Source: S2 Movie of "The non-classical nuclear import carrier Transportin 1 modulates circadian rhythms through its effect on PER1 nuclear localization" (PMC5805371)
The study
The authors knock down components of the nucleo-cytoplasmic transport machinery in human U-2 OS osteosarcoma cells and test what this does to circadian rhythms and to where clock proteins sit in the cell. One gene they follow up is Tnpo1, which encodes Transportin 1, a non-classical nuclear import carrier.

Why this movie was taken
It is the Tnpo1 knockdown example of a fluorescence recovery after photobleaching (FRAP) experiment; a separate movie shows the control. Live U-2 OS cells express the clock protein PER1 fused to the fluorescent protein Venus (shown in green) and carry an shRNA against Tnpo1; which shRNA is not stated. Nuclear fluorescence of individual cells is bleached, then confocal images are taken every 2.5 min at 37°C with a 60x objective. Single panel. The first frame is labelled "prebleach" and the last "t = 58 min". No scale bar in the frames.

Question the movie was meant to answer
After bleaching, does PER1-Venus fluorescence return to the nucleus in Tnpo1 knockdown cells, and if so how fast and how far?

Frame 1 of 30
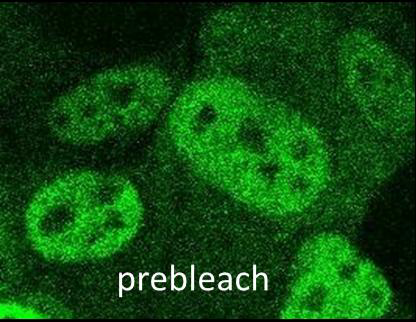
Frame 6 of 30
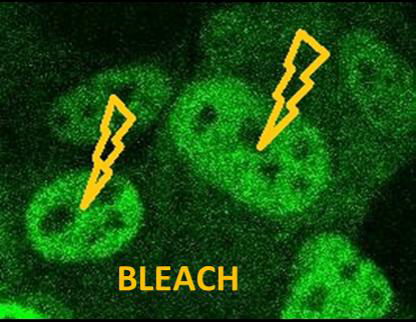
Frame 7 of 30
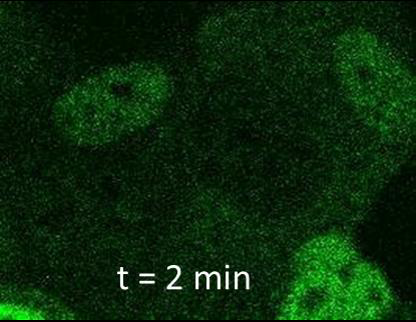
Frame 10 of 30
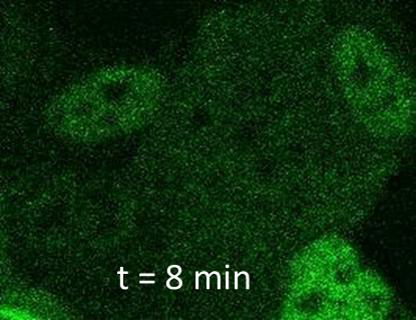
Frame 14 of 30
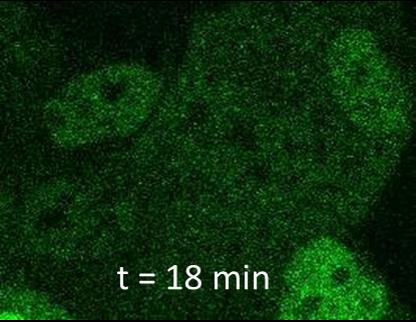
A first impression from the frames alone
The nuclear-to-cytoplasmic ratio settles at less than half its original value, which suggests a retained dark PER1 pool. Seen: the large nucleus starts about 3 times above its cytoplasm, climbs quickly after the bleach, then stays near 1.3 to 1.4 times from about 28 min to 58 min. Established: carriers should treat bleached and bright PER1 alike, so complete exchange would restore the original ratio even after the bleach removed much of the bright pool. Inference: the ratio is less affected by lost Venus and fading than raw recovery is. Taken at face value, roughly half of the nuclear PER1 did not exchange within an hour, while the rest exchanged in minutes. The lower plateau of a Tnpo1 knockdown could therefore reflect more retention or less export rather than slower import. Background light could flatten the late ratio, so the size of the retained share is uncertain.

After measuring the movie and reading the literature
Bleached PER1 nuclei refill only partly
In three of three measurable bleached nuclei (two Tnpo1 knockdown, one control), the clock protein PER1 had not regained its normal nuclear excess over the cytoplasm after an hour; old PER1 that leaves the nucleus slowly would explain this, but its leaving was not measured.

The decisive test is missing: nobody followed PER1 leaving these nuclei. What can be counted is that 3 of 3 measurable bleached nuclei, two knockdown and one control, fail to regain their original nuclear excess within 58 minutes. The two H2O2 movies could not be measured.

In the large knockdown nucleus, tracked and background-corrected, PER1 began 2.4-2.7 times above its cytoplasm, fell to 0.5, reached 1.0-1.3 by 10 minutes and averaged 1.3-1.5 late: 53-56% of the start, not below half. Its ratio may creep up against one cytoplasmic region (p = 0.014; 0.065 without the last frame) but not significantly against the other. Nuclear brightness itself is flat after 28 minutes. The control ends at 67-83%, so the effect is not specific to knockdown.

Is some PER1 retained? Over all frames, a non-exchanging fraction fits best in 3 of 3 nuclei. Without the earliest frames it still wins in 2 of 3; in the large nucleus, slow exchange plus a component mirroring the cytoplasm does as well. The apparent fraction is 0.44-0.48 there, 0.70 in the small nucleus with doubtful cytoplasm, and 0.13-0.31 in the control. Curves cannot tell 'stuck' from 'leaves over hours', and a full-recovery two-rate curve describes the large nucleus's ratio better than a plateau. The fast phase is suspect too: unbleached nuclei brighten in the same minutes, so photoswitching, focus or out-of-focus light may contribute.

The source plots this incomplete recovery in Fig 4C, averaging about 0.48 in control and 0.34 in knockdown and still rising, and reads it as slower import. Under simple linear exchange the normalised ratio instead recovers at the exit rate: halving import leaves the 25% time at 13 minutes, slower exit moves it to 33. Fig 4B medians fall only modestly. The movies give mixed evidence: early influx per unit cytoplasm is normal in one knockdown nucleus (0.088-0.103 against 0.091-0.097 in control) and low in the other (0.038). Longer residence after Tnpo1 loss is therefore a reasonable, untested idea.

It would be a new case of a known kind. Whole-nucleus bleaching of PER2::Venus in brain slices left more than 77% immobile, less without CRY; incomplete recovery in fibroblasts was put down to most PER2 being nuclear. I found no report for PER1, or of TNPO1 changing its exit. Photoconverting nuclear PER1, with and without TNPO1 and leptomycin B, would decide.

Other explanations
1. One slow exchange process plus an optical component (about 25%): the fast phase brings N/C only to about 1.1 in the large nucleus, as out-of-focus cytoplasm, free cleaved Venus, mixing of unbleached planes or photoswitching could; unbleached nuclei brighten in the same minutes. Not separable from a pool in the large nucleus, but fits worse in the small and control nuclei. It can also coexist with the pool.
2. Slow import alone, the source's reading (about 10% as full cause): at constant export it should lower steady N/C and leave the normalised rate nearly unchanged (derivation; a check, 25% time 13.0 min with import halved, 33 min with slower exit). Medians read off Fig 4B fall from about 4.1 to 3.5 while 25% time goes from 13 to 33 min. In the movies, net influx per unit cytoplasm over 2-10.5 min is alike in the large knockdown nucleus (0.088-0.103 per min) and the control (0.091-0.097), diverging later; but the small knockdown nucleus is lower, 0.038, which speaks for slow import. Thus 1 of 2 knockdown nuclei is on each side.
3. Measurement bias (about 10% as main cause): cytoplasm choice moves the large nucleus between 39% and 56%, and the control between 67% and 83%; focus loss may lower late values.
4. Photodamage to transport: untestable.

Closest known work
Nearest opened paper: PMC8795536 (opened by keyword), PER2::Venus, whole-nucleus bleaching in SCN slices, more than 77% immobile in wild type and less than 54% without CRYs. Same: assay, incomplete recovery and retained-pool reading. Different: PER2 in neurons, no TNPO1. Left as new: only the application to PER1 in U-2 OS cells and the untested idea that TNPO1 alters nuclear residence.
PMC5805371 (source, opened): same data, read as slower import. PMC4963210 (opened by keyword): fibroblast nuclei did not recover fully, attributed to more than 90% of PER2 being nuclear, a finite-pool explanation. PMC4169462 (opened by keyword): photoswitching can mimic FRAP components. PMC6251892 (opened by keyword): TEAD raises nuclear TAZ by blocking export. PMC8213786 (opened by keyword): no relevant FRAP passage returned. PMC11455965 (not opened): CapG repeated nuclear FRAP. Searches for PER1 retention or TNPO1 and PER1 exit returned nothing beyond the source.

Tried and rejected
Background light as cause: rejected, the large nucleus stays at 53-56% after subtraction. My first leaning, that slow exchange without a pool explains the data equally well, was narrowed: extending the cut-frame fit to the other nuclei favoured a pool in 2 of 3. 'Slow import cannot explain it' was also narrowed, because the small knockdown nucleus has low early influx. Unbleached neighbour nuclei as an exit test: right nucleus/central cytoplasm 1.46 to 2.34 after bleach, then 1.73; upper-left 1.91 to 1.43; uninterpretable because cell ownership and collateral bleaching are unknown. If the cytoplasm is shared, this fall would suggest some exit within the hour, against a fully stuck pool. Ratios in the H2O2 movies: cytoplasm too dim.

